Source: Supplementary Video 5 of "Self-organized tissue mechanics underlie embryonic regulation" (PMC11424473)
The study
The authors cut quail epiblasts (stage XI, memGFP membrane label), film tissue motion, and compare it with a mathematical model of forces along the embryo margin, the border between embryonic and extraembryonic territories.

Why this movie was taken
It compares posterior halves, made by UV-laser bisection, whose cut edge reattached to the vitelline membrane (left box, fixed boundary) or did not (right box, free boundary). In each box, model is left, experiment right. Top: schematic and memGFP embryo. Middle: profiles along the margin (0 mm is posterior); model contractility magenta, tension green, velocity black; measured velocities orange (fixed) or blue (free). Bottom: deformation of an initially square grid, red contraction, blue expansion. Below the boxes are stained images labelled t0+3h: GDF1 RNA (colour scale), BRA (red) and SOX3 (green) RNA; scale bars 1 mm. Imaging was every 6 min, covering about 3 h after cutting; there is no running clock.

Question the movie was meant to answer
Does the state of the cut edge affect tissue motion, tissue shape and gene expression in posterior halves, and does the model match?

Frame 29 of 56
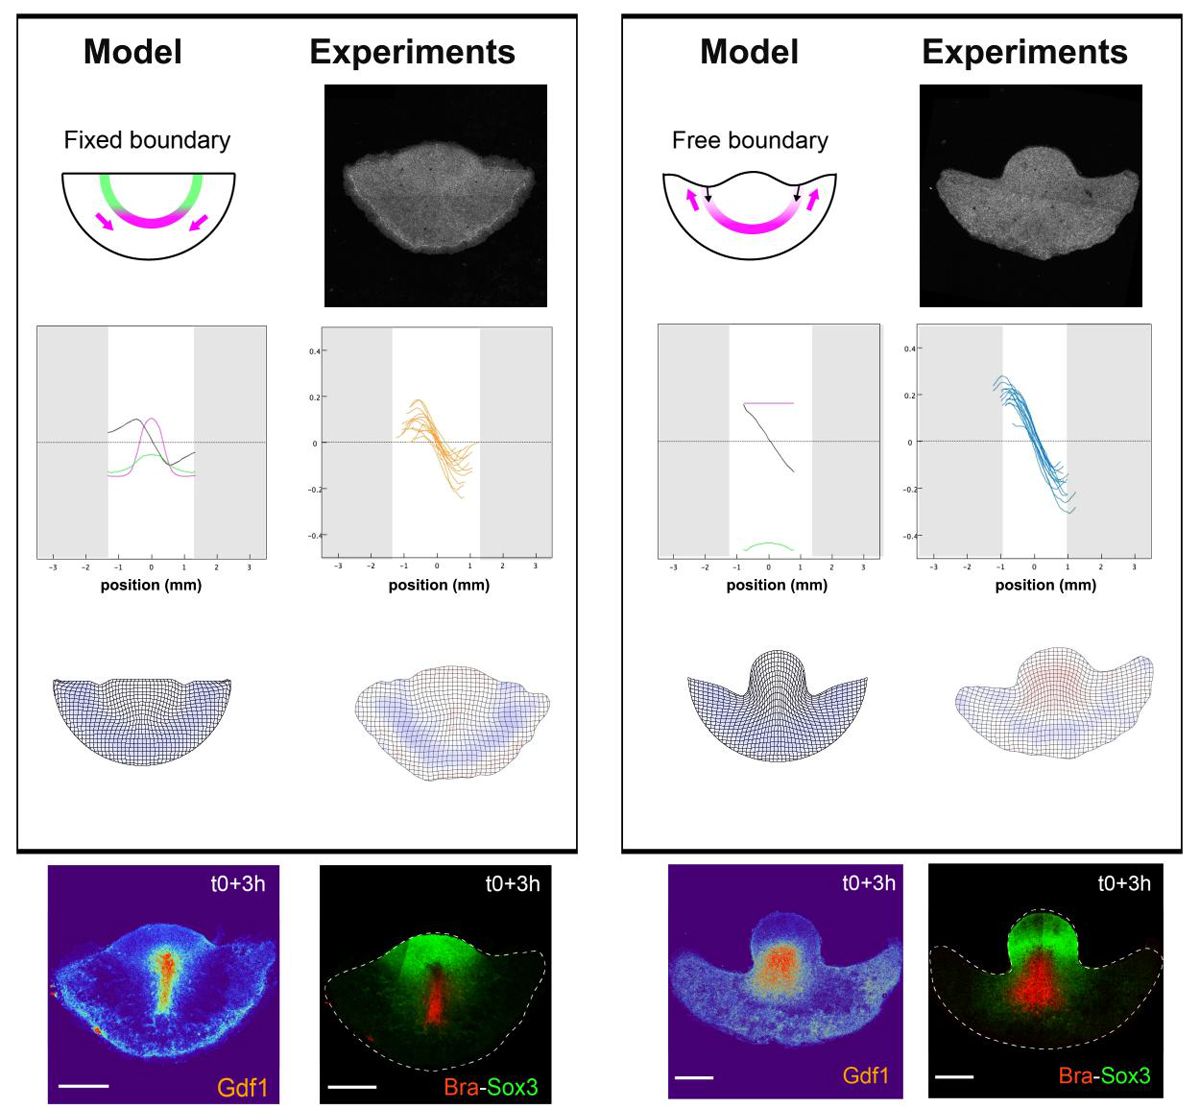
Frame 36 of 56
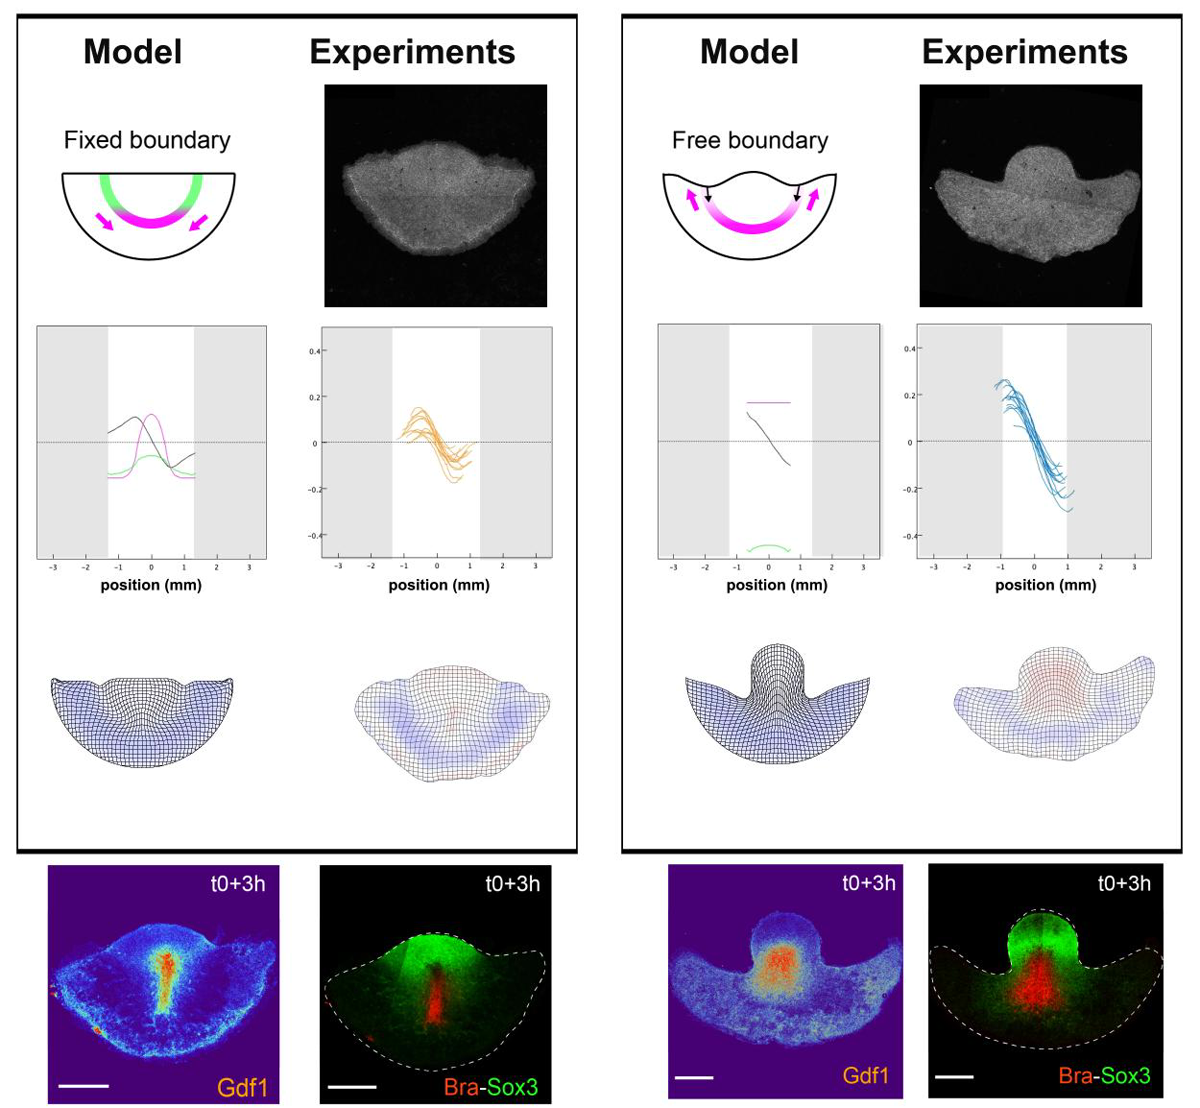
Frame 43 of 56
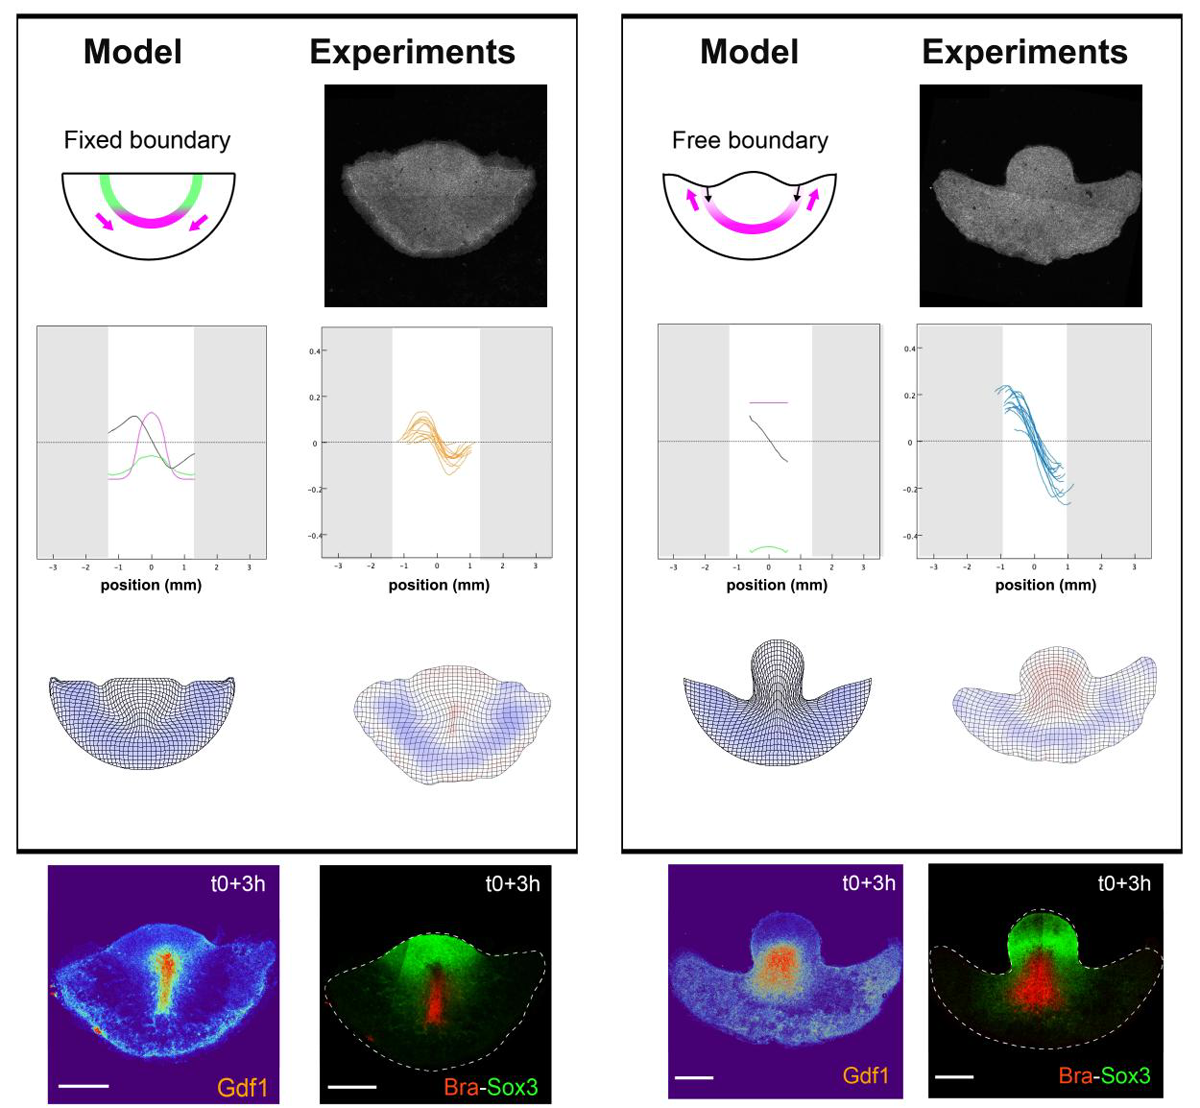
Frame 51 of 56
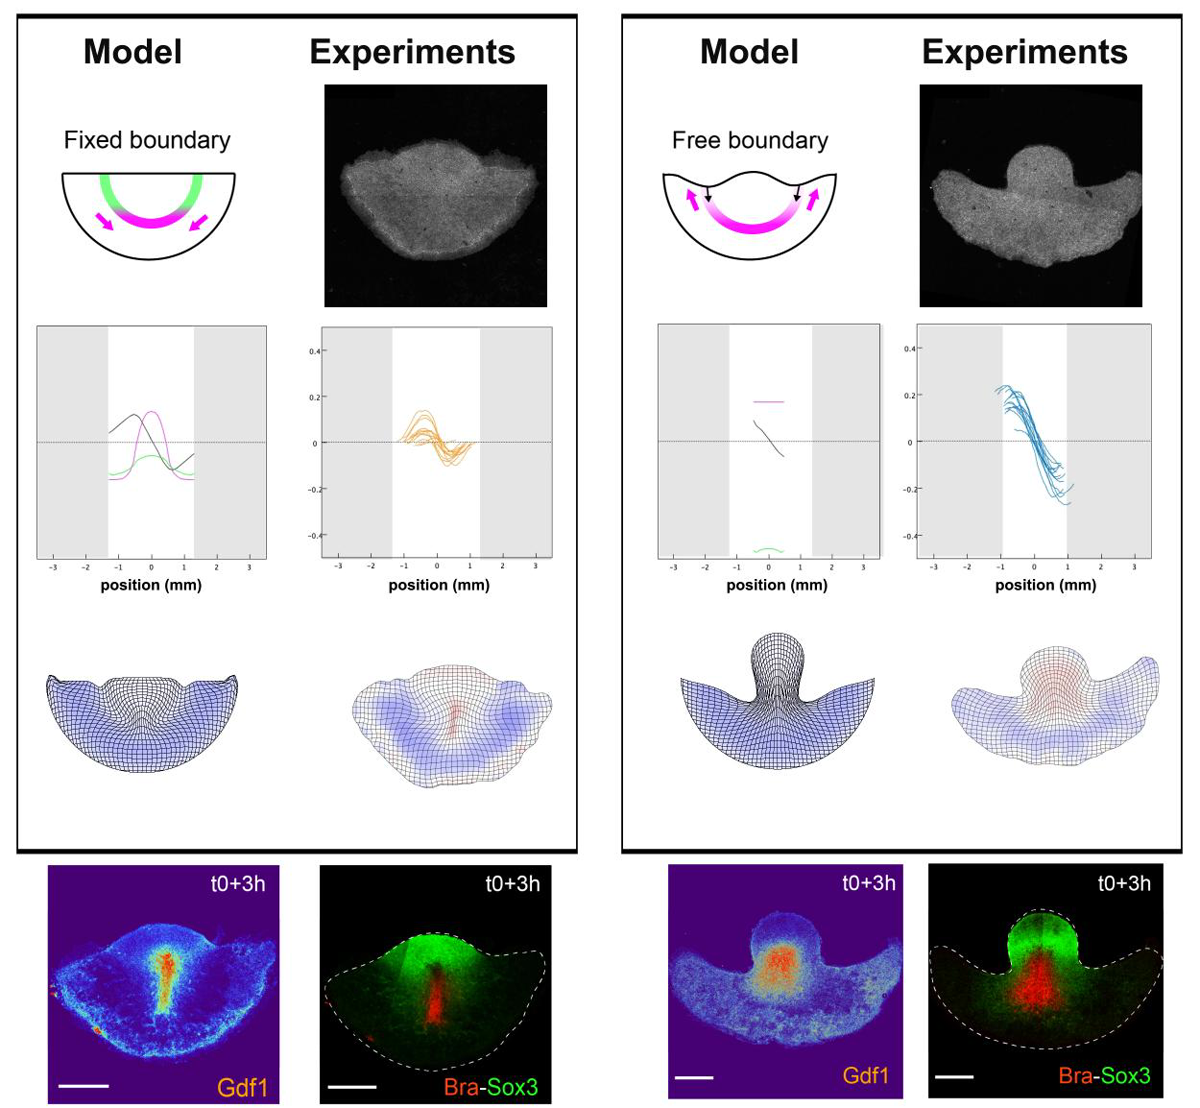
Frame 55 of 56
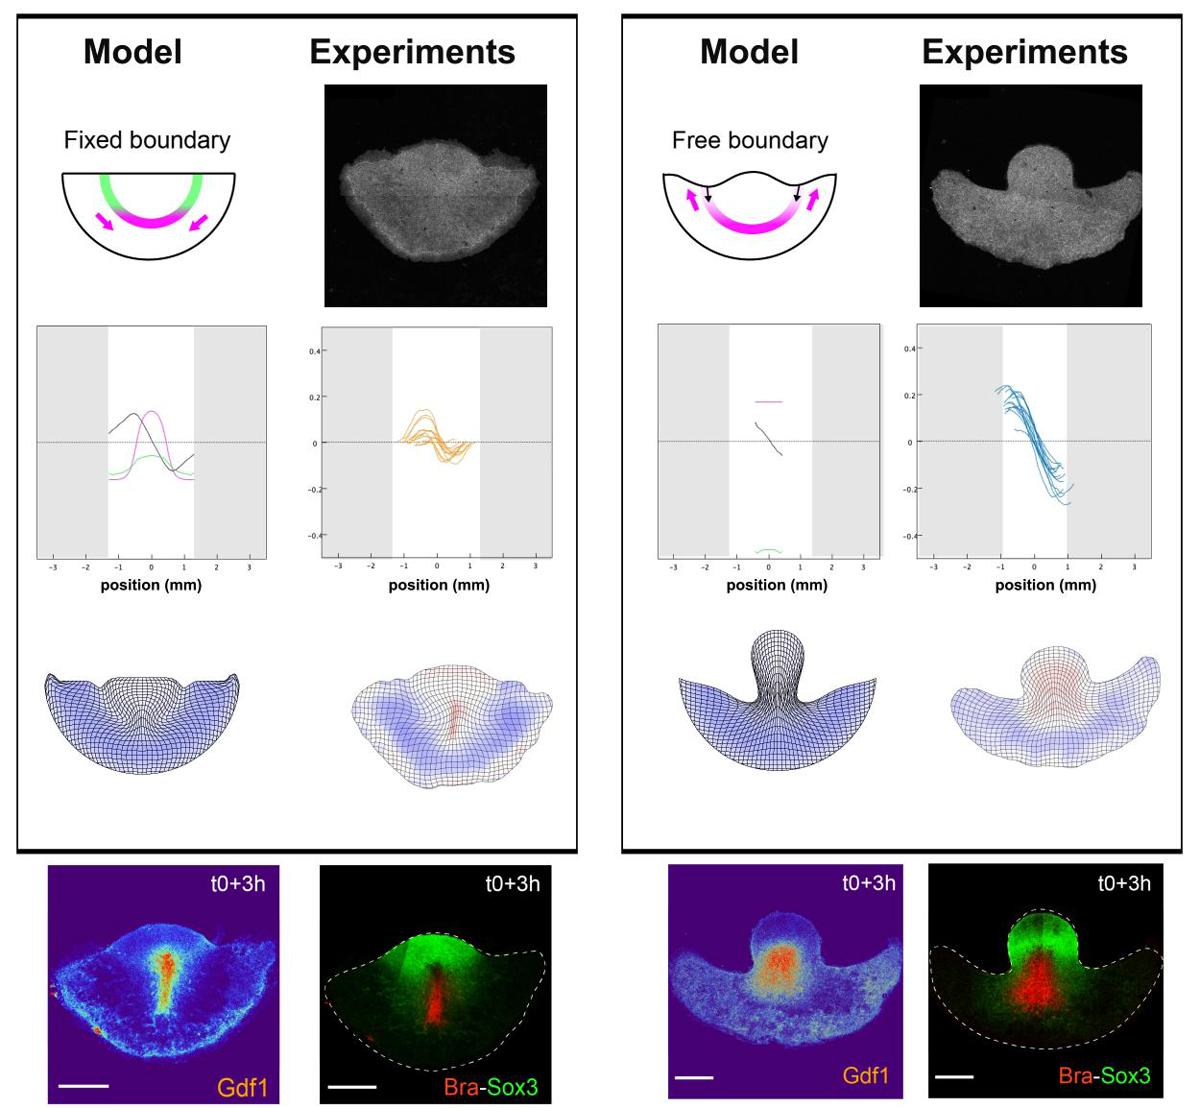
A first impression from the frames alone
Midline area loss strengthens while margin convergence weakens, and the model lacks it. Seen: a contracting strip appears faintly around frame 29, is clear by about frame 38 and grows longer and stronger to the end. Over the same frames the fastest measured margin speeds fall from well above 0.2 to about 0.14. The model's fixed grid shows no comparable strip. Part of the mismatch is expected, because the grid shows accumulated strain and keeps building while any contraction continues. Even so, strengthening under slowing inflow suggests a local process such as ingression, apical constriction or cell thickening that is not simply set by margin flow. The strip resembles the slender GDF1/BRA domain at 3 h. Inference: edge anchoring may permit a streak-specific cell behaviour that the margin-only model does not include.

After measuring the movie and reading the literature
Midline shrinkage is probably the ordinary forming primitive streak
The narrow shrinking strip in the reattached half of a cut quail embryo is real and speeds up late, but it looks like the normal primitive streak, and the model lacks it because the authors left cells sinking into the streak out of that simulation.

Untested first: no movie here resolves cells or blocks ingression, and no simulation with ingression restored was available. The cause of the area loss is therefore inferred, and the kinetics come from one attached embryo.

When a bird embryo begins gastrulation, epiblast cells converge on the posterior midline, lengthen into the primitive streak and leave the surface by ingression. The first reader saw an area-losing strip strengthen in the fixed-edge half while margin speeds fell and the model stayed blank.

The strip is real. It appears in 2 of 2 attached halves shown. In Video 5 its colour rises from near zero at frame 21 to 40 at frame 55, faster after frame 35. Independent flow on the memGFP images gives area loss rising from -0.02 to -0.15 per h, in every setting tried, and none of 212 overlapping comparison boxes shows a larger increase. It is therefore not only accumulated strain. Most deformation is convergent extension, mediolateral -0.39 against lengthening +0.19.

The slowing is partly right. Pooled peak speed falls from about 0.25 to 0.12 mm/h, though that early value depends on pale curves. In the imaged embryo tissue inflow rises until about frame 43, then drops 14-29% while area loss roughly doubles. Some late decoupling is thus seen, in one window of one embryo. The same trend is ordinary in uncut embryos: mean peak speed falls from 0.198 to 0.117 mm/h as the midline gradient steepens from -0.28 to -0.45 per h.

The model mismatch has a printed reason. The authors include an ingression term for intact embryos and omit it for posterior halves, calling it inessential and of limited contribution. In the intact model it switches on around 5 h, about t0+3h here. Chick work reports ingression accelerating as the streak forms and strongly negative divergence in the streak.

Anchoring is unresolved. In Video 5 the free half's area loss fades while the fixed half's grows, one embryo each. Intact embryos are themselves mechanically continuous, and Video 6's free half, which forms a strong strip, reattached for a time. The paper's whole-margin contraction of free halves already predicts an early, broad pattern, so a separate streak behaviour is not needed.

Best reading: the ordinary primitive streak, with ingression or apical constriction as the probable sink. The strip, the model's blank midline and the reason are in the source paper. The remaining addition is a small one: area-loss timing in one attached and one free half.

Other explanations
1. Only accumulated strain. Against: rates rise in two measurements and in all settings tried. For: Video 6's strip later plateaus. 5%.
2. Pooled margin curves mislead. For: early fast curves may include motion before reattachment (inferred); in the imaged embryo inflow rises until about frame 43 and Fig. 4g's midline stays intense. Against: inflow in that embryo does fall 14-29% in the last window. It explains part of the contrast, not all. About 50% that it contributes.
3. Anchoring changes the streak's area-loss programme. For: in Video 5 the fixed half accelerates and the free half decelerates, 1 embryo each; fixed colour reaches 40, free stays near 27. Against: Video 6's free half forms a strong strip, but Extended Data Fig. 6f marks reattachment at about 2.5-3 h before a second cut at 5 h, so it is not a clean free-edge test. The broad free lobe is already explained by the paper as whole-margin contraction. 12%.
4. Rendering or tracking artefact. Against: separate flow finds it in the same place and the rise exceeds the box-to-box spread. The flow map is noisy and patchy. 2%.

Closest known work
Nearest: PMC11424473 (source, opened), same strip, same model omission and its reason. Left as new: only the area-loss time course in one attached and one free half.
PMC4029171 (opened, passages): chick ingression accelerates as the streak forms, with apical constriction and a Nodal community effect; same local process, no cut halves or margin profiles.
PMC10699781 (opened, passages): HH3 streak has strongly negative planar divergence attributed to ingression, in experiment and model; not cut halves.
PMC7511600 (opened, passages): review; isotropic strain from growth and ingression, anisotropic from rearrangement and shape change.
PMC10171865 (not opened, abstract): ingressing mouse streak cells constrict apically.
The authors' earlier quail study (reference 6), source of the ingression mode, was not found and not read.

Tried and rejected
Accumulated strain alone: rejected.
Rendering artefact: rejected by independent flow and the box comparison.
My first claim that convergence in the imaged embryo only rises: withdrawn, since flanking inflow drops 14-29% in the last window, although the box mediolateral strain rate still rises.
My first claim that intact embryos and Video 6 show anchoring is not required: withdrawn as too strong.
Flow at rows just posterior to the strip gave no clean inward pattern.
The automatic tissue mask failed in the free panel, so free rates are from boxes by panel position.
Cell segmentation was not possible at about 215 px per half. Blocking ingression and staining matched embryos cannot be done here.

